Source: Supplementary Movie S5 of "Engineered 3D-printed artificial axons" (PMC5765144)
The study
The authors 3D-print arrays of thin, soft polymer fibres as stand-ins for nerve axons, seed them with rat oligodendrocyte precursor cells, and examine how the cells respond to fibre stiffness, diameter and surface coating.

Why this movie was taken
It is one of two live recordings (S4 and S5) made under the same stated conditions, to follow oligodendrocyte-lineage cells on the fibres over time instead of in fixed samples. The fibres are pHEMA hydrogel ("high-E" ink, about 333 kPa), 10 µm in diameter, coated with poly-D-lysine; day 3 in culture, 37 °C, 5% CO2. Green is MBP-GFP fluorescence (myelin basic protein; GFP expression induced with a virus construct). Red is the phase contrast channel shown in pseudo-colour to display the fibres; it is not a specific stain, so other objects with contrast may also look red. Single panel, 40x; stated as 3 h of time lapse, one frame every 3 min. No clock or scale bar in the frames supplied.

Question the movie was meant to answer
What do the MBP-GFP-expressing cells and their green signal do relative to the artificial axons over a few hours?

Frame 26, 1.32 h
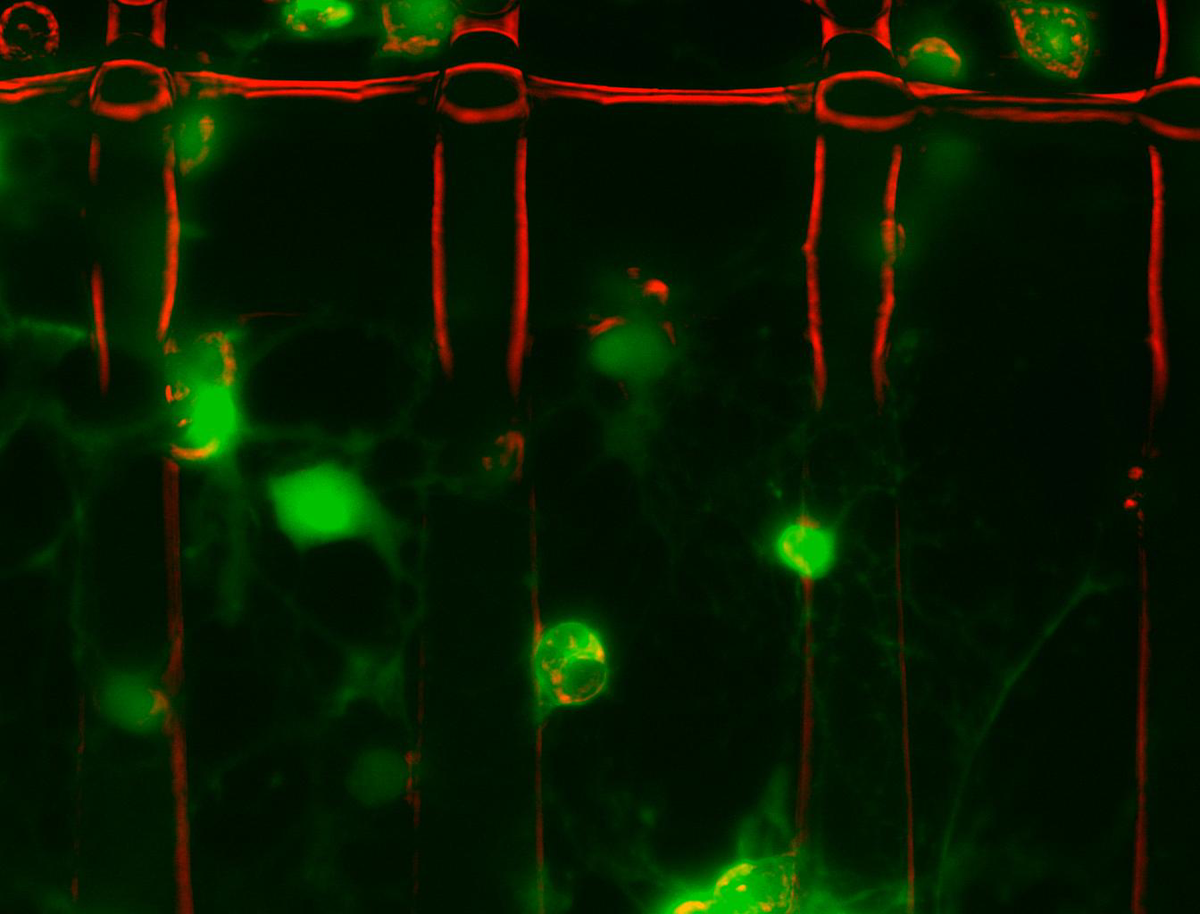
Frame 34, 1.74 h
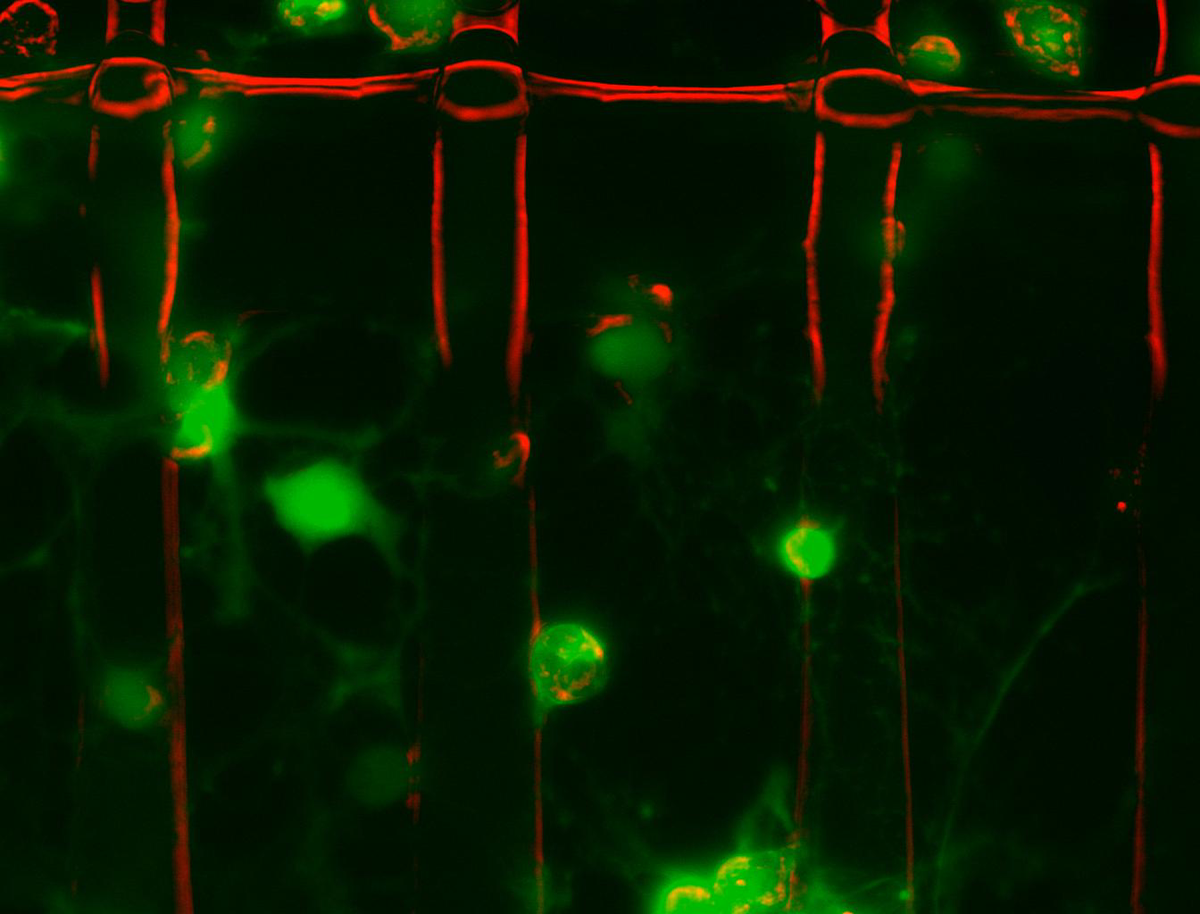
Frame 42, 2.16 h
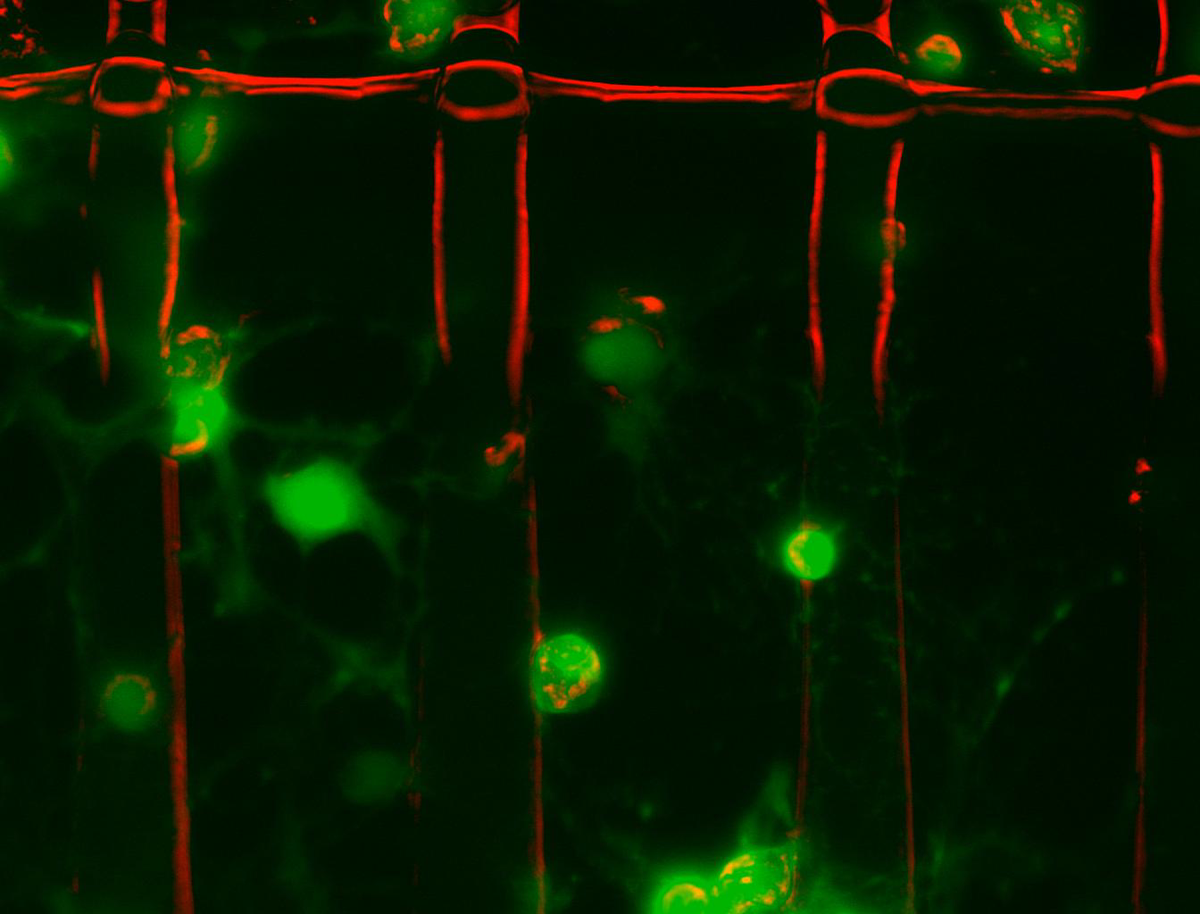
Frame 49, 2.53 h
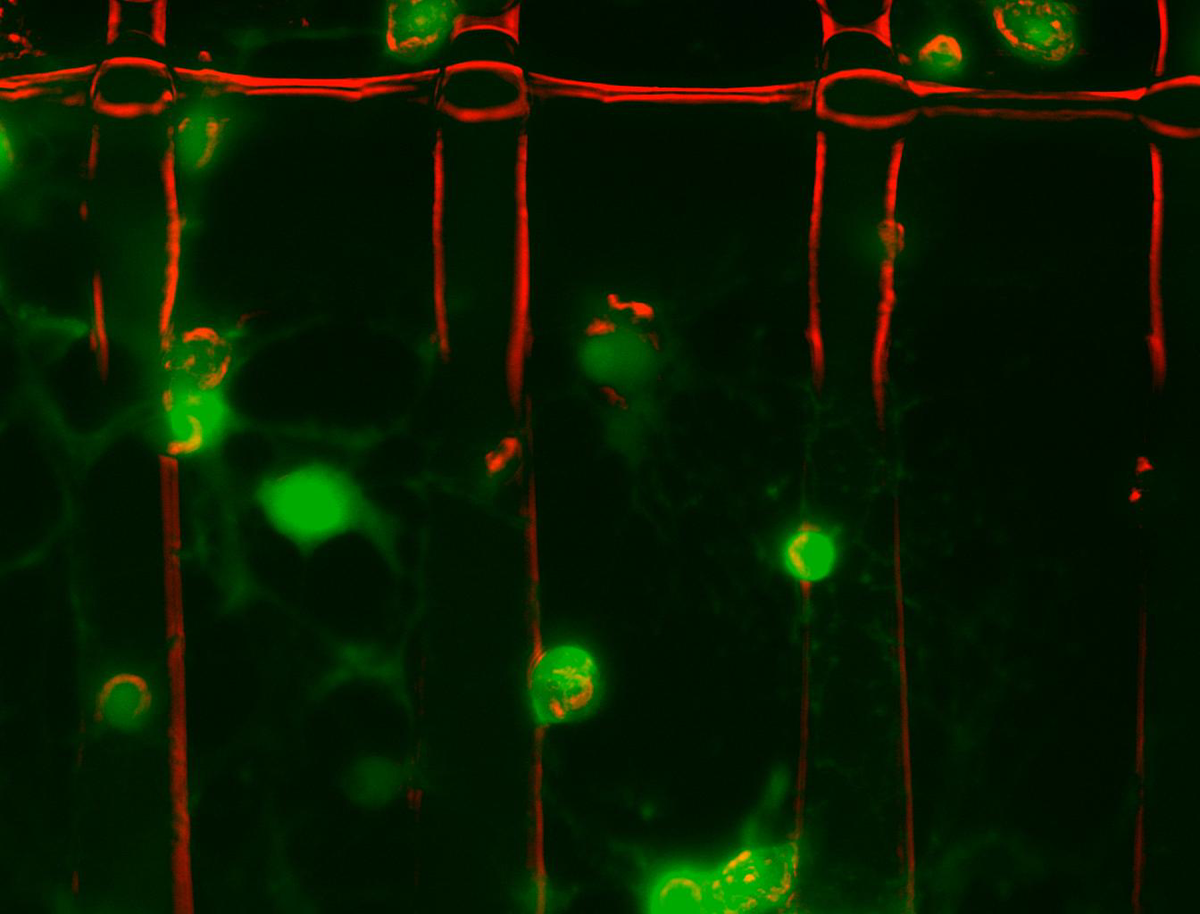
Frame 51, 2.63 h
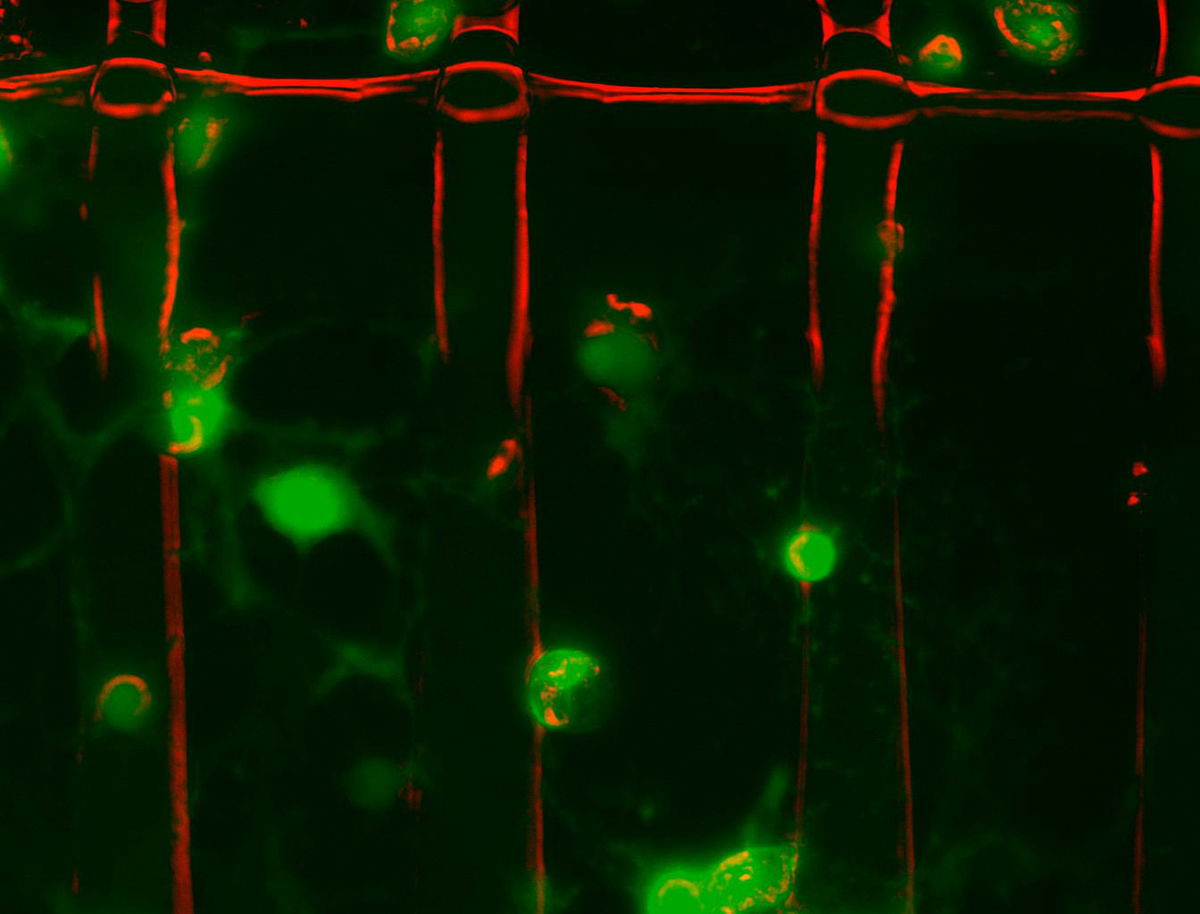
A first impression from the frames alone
A process that persisted for two hours beads from tip to shaft, then vanishes in one frame interval. Seen: the thin process stays traceable for about 2 h without advancing. Its tip beads by about 1.9 h, the shaft becomes separate swellings at 2.16 h, the swellings remain at 2.21 h, and nothing is left at 2.26 h or later. Inference: orderly withdrawal should shorten it progressively, so this sequence fits local swelling or cytoskeletal failure followed by membrane rupture, like the fragmentation known from degenerating axons. Losing attachment and swinging out of the focal plane would also explain the last step. The background does not describe catastrophic process loss on these fibres.

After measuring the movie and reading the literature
A cell process beads, then loses all fluorescence
In one recording, one long thin arm of a myelin-forming cell swelled into bright beads that dimmed in place and were gone within about ten minutes, which fits a degenerating arm leaking its contents rather than being pulled in, although leakage itself was not tested.

What cannot be said comes first. No membrane dye, calcium signal, z-stack or visible owner soma exists here, so membrane rupture and cell death are inferences, and the one leakage sign looked for, a background haze, failed.

What is seen is one process in one movie. A long thin MBP-GFP process runs obliquely across open space towards the rightmost fibre. It persists for about two hours, grows uneven from frame 36-38, becomes separate swellings at frame 42 and is absent from frame 44 onward. Unevenness rises from about 0.25 to 0.4, then to 0.8-0.96. The first reader's description is right, with two refinements. Distal signal falls over three intervals, 56.6k, 49.5k, 33.6k, 8.6k, the last value being another cell's mesh. And the swellings are mostly enlarged older varicosities, not a new regular chain.

The three beads dim in place before they vanish, neighbouring fine structures stay sharp, and the tip does not draw back. This makes defocus and orderly retraction less likely than local membrane failure. Beads breaking off and drifting away remain possible.

A patch of cell beside the base dims in the same frames, 76.9 to 53.2 to 46.4, which suggests that the cell and not only the process was failing, if the two are joined; the link lies outside the frame. Two other somata go dark shortly before, and a central arbor had become dots. But that is 2 of about 15 somata (by eye), one at the edge and one out of focus, and both could have moved away. Other measured somata do not drop. I therefore do not claim death across the field. Light stress is untested.

In S4, under the same stated conditions, one comparable process thins but lasts to the end. An automated search flagged more abrupt changes in S4 than in S5, many of which look like moving membrane but were not all inspected, so no rate can be compared.

The source paper cites S4 and S5 as recordings of membrane deposition and does not mention this in the passages found; Fig. 4 is still images. The nearest opened work, PMC8612704, describes the same order of swelling, enlargement and bursting with loss of GFP in injured axons; PMC3676349 reports process loss and some death in cultured oligodendrocytes. What is new is only the cell type and setting. It is a real, ordinary event, useful as a reminder that S5 does not show only wrapping.

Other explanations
1) Detachment or swing out of focus (about 15%). For: the process spans open space, single focal plane, 2 px jitter at f44. Against: beads hold position f42-43 while dimming, no displaced or blurred ghost at f44, neighbours stay sharp, 41% of distal signal already lost by f43, skirt dims too.
2) Physical fragmentation, beads breaking off and drifting away intact (about 12%). For: shaft between beads is nearly gone at f43; all are absent at f44. Against: each bead dims in place first; no loose beads seen nearby at f44.
3) Orderly retraction into the soma (about 5%). For: some varicosities slid baseward over f20-42. Against: tip stays at x 1118-1123 from f36 to f43; the proximal strip falls too, 28.7k, 18.2k, 15.3k at f42-44, though that strip overlaps other green structures.
4) Bleaching, display or refocus artefact (about 3%): loss is local and permanent.
Within the best reading, local degeneration of the process with a surviving cell is about as open as whole-cell death, since the owner soma is not seen. The two dark somata may have floated off or left the view, especially the upper-right one, which smears sideways at f40.

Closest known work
NEAREST, opened by passages: PMC8612704. Live injured sensory axons thin, form small swellings that enlarge, then fragment; GFP-retaining swellings are followed by dextran-positive fragments without visible GFP, read as bursting with release of soluble GFP. Same order of events. Differs: neurons, known trigger, dye and calcium readouts.
PMC3676349 (opened): cultured rat oligodendrocytes retract processes under NMDA or cutting and regrow with an intact soma; two of seven traced cells died (data not shown). Same cell type; no beading-to-blackout sequence in the passages read.
PMC3267745 (opened): time-lapse of oligodendrocyte processes on axons, continual extension and retraction, membranous bubbles; no such sudden loss in the passages read.
PMC11759361, PMC10636046 (opened): later artificial-axon papers; keyword passages returned nothing relevant.
Not opened: PMC4490561 (beads-on-a-string in apoptotic monocytes) and PMC10987646 (membrane rupture in ferroptosis).
LEFT AS NEW: only the cell type and setting, one oligodendrocyte-lineage process on a printed fibre, seen once and without a mechanism test.

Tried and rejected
Released GFP as haze at f43: 1-2 grey-level blocky change, not used. Regular fixed-wavelength pearling: bead positions follow older varicosities. Automated search for abrupt losses: first run gave no output; second was dominated by moving bright cells; the strict version finds the process, skirt and both somata in S5 (18 flags, several for the same event) but raises more flags in S4 (28), not all inspected. So it does not show that S5 is special, and no rate is compared. Field-wide death: rejected as a claim, 2 of about 15 somata. Owner soma: not traceable, the process leaves through the bottom edge.

